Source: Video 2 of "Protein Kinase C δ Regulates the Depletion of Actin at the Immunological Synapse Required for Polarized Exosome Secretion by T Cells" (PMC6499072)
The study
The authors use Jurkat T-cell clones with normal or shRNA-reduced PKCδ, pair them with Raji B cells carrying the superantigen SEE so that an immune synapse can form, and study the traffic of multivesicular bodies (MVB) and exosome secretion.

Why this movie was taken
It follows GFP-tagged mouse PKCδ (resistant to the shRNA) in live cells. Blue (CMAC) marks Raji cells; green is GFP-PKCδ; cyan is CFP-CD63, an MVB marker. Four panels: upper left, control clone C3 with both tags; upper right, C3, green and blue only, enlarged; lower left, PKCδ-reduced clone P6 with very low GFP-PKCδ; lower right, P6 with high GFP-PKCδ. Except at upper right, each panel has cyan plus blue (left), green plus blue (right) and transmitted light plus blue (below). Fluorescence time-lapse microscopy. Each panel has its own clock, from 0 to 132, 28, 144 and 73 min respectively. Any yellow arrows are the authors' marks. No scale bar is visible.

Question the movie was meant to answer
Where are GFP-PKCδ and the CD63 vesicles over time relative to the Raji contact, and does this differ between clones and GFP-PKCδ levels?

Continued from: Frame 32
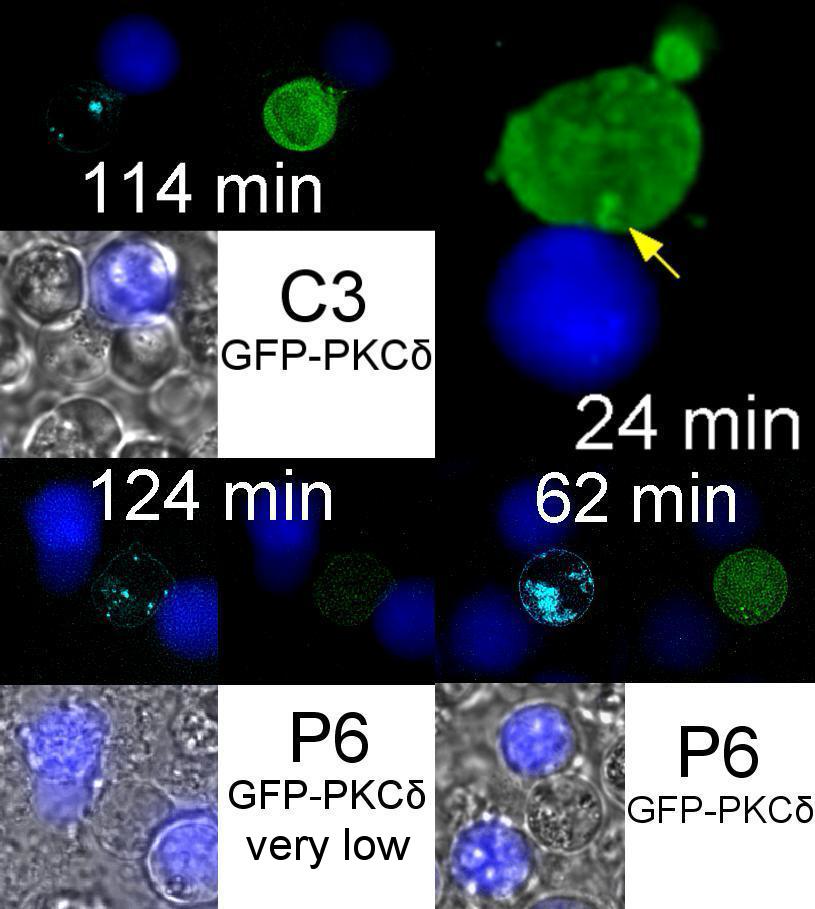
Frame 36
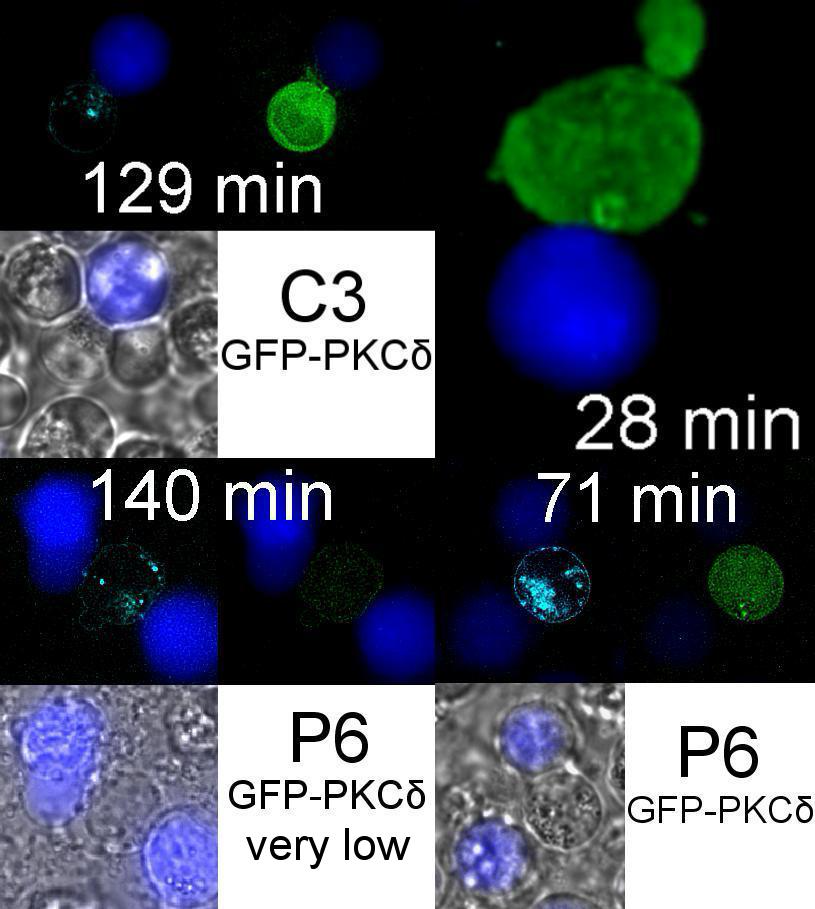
The enlarged C3 cell keeps GFP-PKCδ on its synaptic ring from 24 to 28 min, with a bright rim around a dim centre just inside the Raji contact. This persistence makes a passing membrane fold less likely and fits PKCδ held on a vesicle membrane, probably by diacylglycerol, though the vesicle remains unidentified. Its far-side bleb lengthens by 27 to 28 min, so that cortex still yields.

The very-low P6 cell brings CD63 vesicles closer to its partner late: they group mid-cell at 128 to 132 min, spread toward the contact at 136 and gather loosely beside it at 140. The Raji cell has itself moved round toward that side, and the T cell's outline becomes lobed, so part of the approach may come from the cells shifting. Others remain along the upper margin and opposite side. Earlier approaches did not last.

The first C3 cell's CD63 loosens at 118 min, shows a ring-like body again at 121 to 125 min, then a bright spot at 129, as a large CD63-lined compartment passing through the focal plane would. Fine GFP-PKCδ-containing projections replace the distinct neck. The higher-expressing P6 cell keeps its main CD63 mass toward the lower Raji cell, with recurrent GFP-PKCδ spots there.

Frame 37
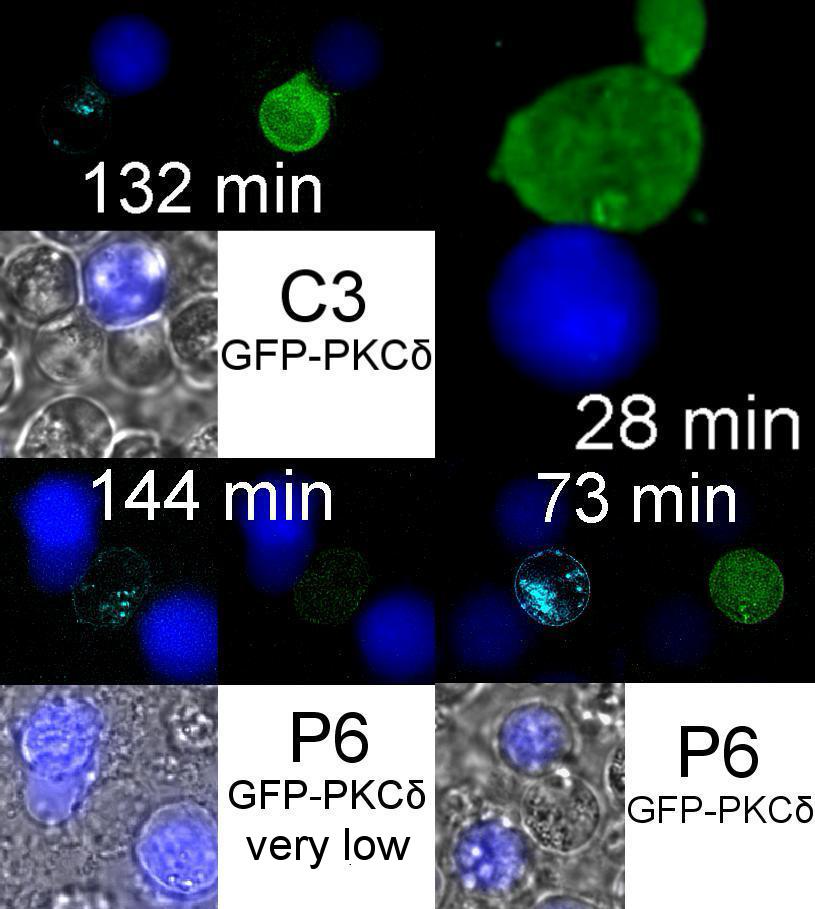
The first C3 cell ends with its CD63 vesicles still on the Raji side. By 132 min its fine projections have mostly given way to a broad cone filled with GFP-PKCδ, and the dim, probably nuclear, region lies behind it. Small, faint CD63 vesicles fill the cone, but the brightest cluster sits at its base, near the middle of the cell, with a few at the far edge. Cortical remodelling probably rebuilt this extension, although a focus shift may contribute. GFP-PKCδ forms no distinct synaptic patch, so MVB polarity appears to outlast its strongest recruitment.

The very-low P6 cell rounds up again. Its few CD63 vesicles remain in the Raji-facing half at 144 min but stop short of the contact, so the late approach is still incomplete. The higher-expressing P6 cell keeps its CD63 mass and small GFP-PKCδ spots toward the lower Raji cell. The enlarged C3 sequence has already ended at 28 min.

Together, these cells fit PKCδ supporting stable MVB polarity, but single examples cannot establish that, and no exosome release is resolved.

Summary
A Jurkat T cell that recognises SEE on a Raji cell builds a synapse. In other work, diacylglycerol made there activates PKCδ, which is needed for actin remodelling, for centrosome and MVB polarisation and for exosome secretion [PMC7177964]. The first C3 cell shows PKCδ at the contact and MVBs behind it. GFP-PKCδ marks its Raji-facing edge from 0 min and stays on a narrow neck after an unlabelled cell takes the place of its body, then fades to the cytoplasmic level by 99 min. CD63 vesicles gather behind it by 29 min and remain mostly on that side at 132 min. The enlarged C3 cell deforms, blebs, and shows a GFP-PKCδ spot just inside the contact from about 18 min, which becomes a ring at 22 to 28 min. The very-low P6 cell moves onto a new Raji partner by 8 min and spreads on it, but its CD63 vesicles approach only transiently until a late, incomplete grouping at 128 to 144 min. The higher-expressing P6 cell turns between about 26 and 36 min, which carries its vesicles to the lower Raji side, and keeps most of them there to 73 min. No exosome release is resolved.

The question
The movie answers this partly. In the first C3 cell, GFP-PKCδ sits at the Raji contact (0, 29 and 62 min) with CD63 vesicles beneath or behind it (29 to 132 min). The enlarged C3 cell shows only local PKCδ enrichment (18 to 28 min), and CD63 is not shown. With very low GFP-PKCδ, CD63 vesicles do not hold a position at the contact (32, 68, 108 min). With higher GFP-PKCδ, four fifths or more of the bright CD63 signal stays in the half facing one Raji cell (34, 54, 73 min), although some stays opposite, the cell's turn brought it there, and PKCδ forms spots rather than a synaptic band. This fits PKCδ supporting MVB polarity, but does not show that it must accumulate at the synapse to do so: another movie of this study shows a cell with no GFP-PKCδ accumulation there, and PKCδ is the novel PKC not listed at the synapse in other work [PMC3994095]. One cell per condition, focus shifts, cell rotation and different partner geometry prevent a firm conclusion.

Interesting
1. The enlarged C3 cell carries GFP-PKCδ on a ring inside the contact (22 to 28 min) that began as a spot. This could be a diacylglycerol-rich vesicle, perhaps an MVB or endosome. I am confident of the ring but not of its identity. Imaging a diacylglycerol sensor, CD63 and a membrane dye together in z-stacks would test this.

2. The higher-expressing P6 cell shows recurrent GFP-PKCδ spots within its CD63 mass (20 to 73 min, arrowed at 54) that turn with it. PKCδ might act on MVBs directly as well as at the synapse. My confidence is moderate: most of the densest CD63 signal has no GFP, and similar spots occur in cells shown expressing GFP-PKCδ in another movie of this study, which argues against CFP bleed-through, but autofluorescent lysosomes remain possible. Untagged cells, a spectrally distant tag and a C1-domain mutant would help.

3. The very-low P6 cell leaves its first neighbour and spreads on another Raji cell without stable MVB convergence, so adhesion may need less PKCδ than organelle polarity does. I am confident of the attachment and moderately so of the uncoupling. In PKCδ-deficient cytotoxic T cells, the centrosome reorients but lytic granules do not polarise [PMC5897431], so the defect here could lie in vesicle transport or in the centrosome. Tracking centrosome, F-actin and CD63 in 3D across many conjugates, with GFP-PKCδ measured per cell, would show which step fails.

